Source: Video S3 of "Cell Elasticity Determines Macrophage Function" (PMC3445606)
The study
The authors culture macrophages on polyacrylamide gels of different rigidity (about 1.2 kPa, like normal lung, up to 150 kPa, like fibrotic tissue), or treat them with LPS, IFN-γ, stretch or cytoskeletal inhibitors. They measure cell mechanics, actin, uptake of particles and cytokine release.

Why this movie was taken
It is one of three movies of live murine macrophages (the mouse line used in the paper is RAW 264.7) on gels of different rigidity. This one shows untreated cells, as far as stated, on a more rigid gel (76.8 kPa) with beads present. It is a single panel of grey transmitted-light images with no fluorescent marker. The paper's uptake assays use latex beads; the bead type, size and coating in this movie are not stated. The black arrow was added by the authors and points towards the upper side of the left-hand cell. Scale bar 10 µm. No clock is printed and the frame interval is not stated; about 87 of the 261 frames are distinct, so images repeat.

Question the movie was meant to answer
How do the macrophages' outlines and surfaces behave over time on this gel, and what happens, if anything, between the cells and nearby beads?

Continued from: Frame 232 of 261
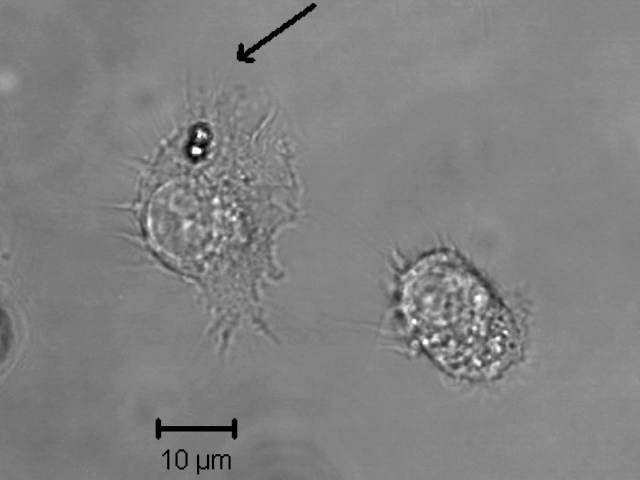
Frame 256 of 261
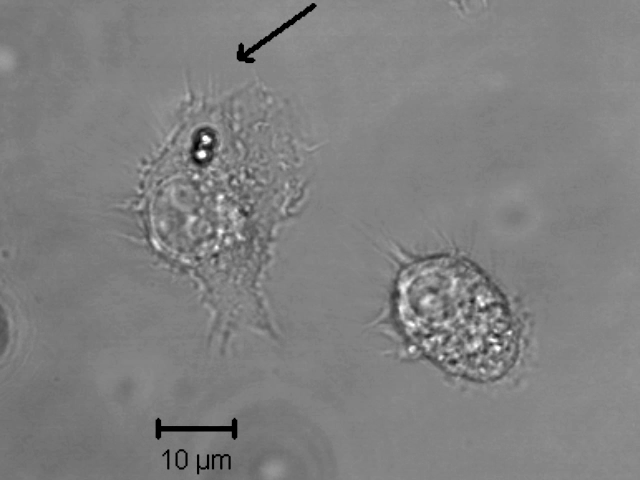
The bead-side macrophage is still carrying the bound bead pair inward. The pair moves almost another 1 µm toward the granular cytoplasm beside the nucleus, with its axis almost unchanged, while the nucleus creeps about 0.5 µm, mostly toward the beads. Beads and nucleus thus close on each other, so a shift of the whole body cannot explain the beads' travel. Retrograde actin transport remains the best explanation, but with no cup or closing rim visible, the beads could be on the surface or inside.

The same cell redistributes its edge. On the outer flank it draws in the hooked corner by about 2 µm, smoothing the notch, as expected when an adhesion yields to actomyosin tension. Farther up, its thin sheet spreads slightly and puts out a fine spike while the straight ridge breaks up, so that ridge was a transient fold. Its two-pronged tail stays anchored.

The neighbour remains rounded, but its body and nucleus shift about 0.5 to 1 µm back toward its spiky side. Its longest processes there disappear midway, leaving shorter, tapered ones, which suggests detachment or retraction, although refocusing could contribute. Its front barely moves, so it is redistributing cytoplasm without resuming its advance.

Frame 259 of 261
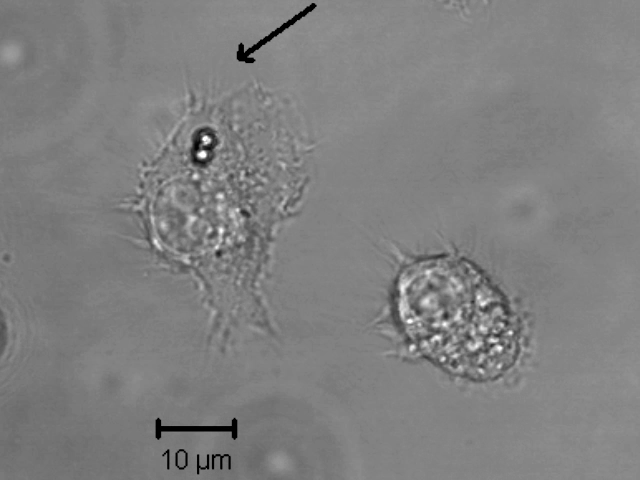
The bead-side macrophage keeps hold of the bead pair, which stays essentially in place with its axis fixed over this brief interval. Three free, out-of-focus bodies around the cells shift about 1 to 2 µm in roughly the same direction, suggesting slight flow or a focus-related shift. The pair does not follow, which again favours attachment. Too little time passes to tell whether inward transport has stopped. The movie ends with strong evidence for binding and inward movement, but with no visible cup or sealing rim, internalisation remains unproven.

The same cell's nuclear-side margin beside the beads looks straighter between its spiky corners, as cortical tension between adhesions would produce, although refocusing probably sharpens it and a few dark granules. Its nucleus and two-pronged tail hold still.

The neighbour stays rounded, with its short rear processes and ragged front fringe in place, so it shows no renewed advance.

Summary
These macrophages combine actin-driven ruffling and spreading with contraction against adhesions; particles bound at the edge can be moved inward, probably by retrograde actin flow. Frame numbers serve as times because the interval is unknown; every third frame is a new image.

From frames 1 to 91, the bead-side cell draws in its narrow tip while the touching bead pair (each a little over 2 µm) tumbles freely nearby, jumping about 1 µm between images. From 91 to 106 the pair enters the fringe of fine processes and stops tumbling, still about 3.5 µm from the cell body. It then runs inward almost straight: about 4 µm by 139, 2.6 µm more by 187 and nearly 3 µm more by 259, slowing as it goes. It overlaps the cell edge by 172. The nucleus creeps about 3 µm away from the beads up to 127, then about 1 µm back after 187, so it does not carry them. Meanwhile, the opposite lamella draws back about 4 µm (95–140), with one long process recoiling near 202, and a thin sheet spreads on the bead side (from 187).

The neighbour pushes cytoplasm into its lamella (28–67), rounds up (91), advances again (187–202), then absorbs most of the sheet (232). Its nucleus ends about 4 µm nearer the lamella's original front, and its rear advances too, but that front gains no ground.

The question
The movie answers the question partly. It answers clearly that both outlines stay active on this gel: ruffles, folds and spikes come and go, and edges hollow between anchor points (frames 67, 127, 187, 259). The bead-side cell very probably holds the bead pair from about 106 to 127 and carries it inward (106–256), because the pair loses its rotation and travels straight while free bodies wander. Membrane spreading past the beads also helps bring them inside the outline. No phagocytic cup or closing rim is visible, so engulfment is unproven. The neighbour captures nothing. One movie at one rigidity cannot show a stiffness effect.

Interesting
1. The bead pair stops rotating (106) and starts a straight inward run while still outside the cell body. Filopodia may capture and reel in particles, as reported for other phagocytes (PMC6032007). Confidence is moderate to high for attachment, moderate for filopodia; no gripping process is resolved. Label membrane and actin, and compare coated with inert beads. In fibroblasts, actin polymerisation drives such surface transport more than myosin II does (PMC5299216), so inhibit each separately.

2. The bead-side cell loses lamella opposite the beads and spreads near them. The loss starts near 95, before the pair stops tumbling, while the spreading follows binding (from 187). Binding could strengthen a turn but probably did not start it. Confidence is low, from one cell. Place beads on chosen sides with optical tweezers and image Rac activity.

3. The neighbour's cytoplasm flows into its lamella and back at least twice, while the front gains nothing (28–91, 187–232). Its cortical tension and adhesion may alternate in dominance. Confidence is high for the reversals, low for the mechanism. Image myosin and adhesions, measure traction, and test partial myosin inhibition across gel rigidities.

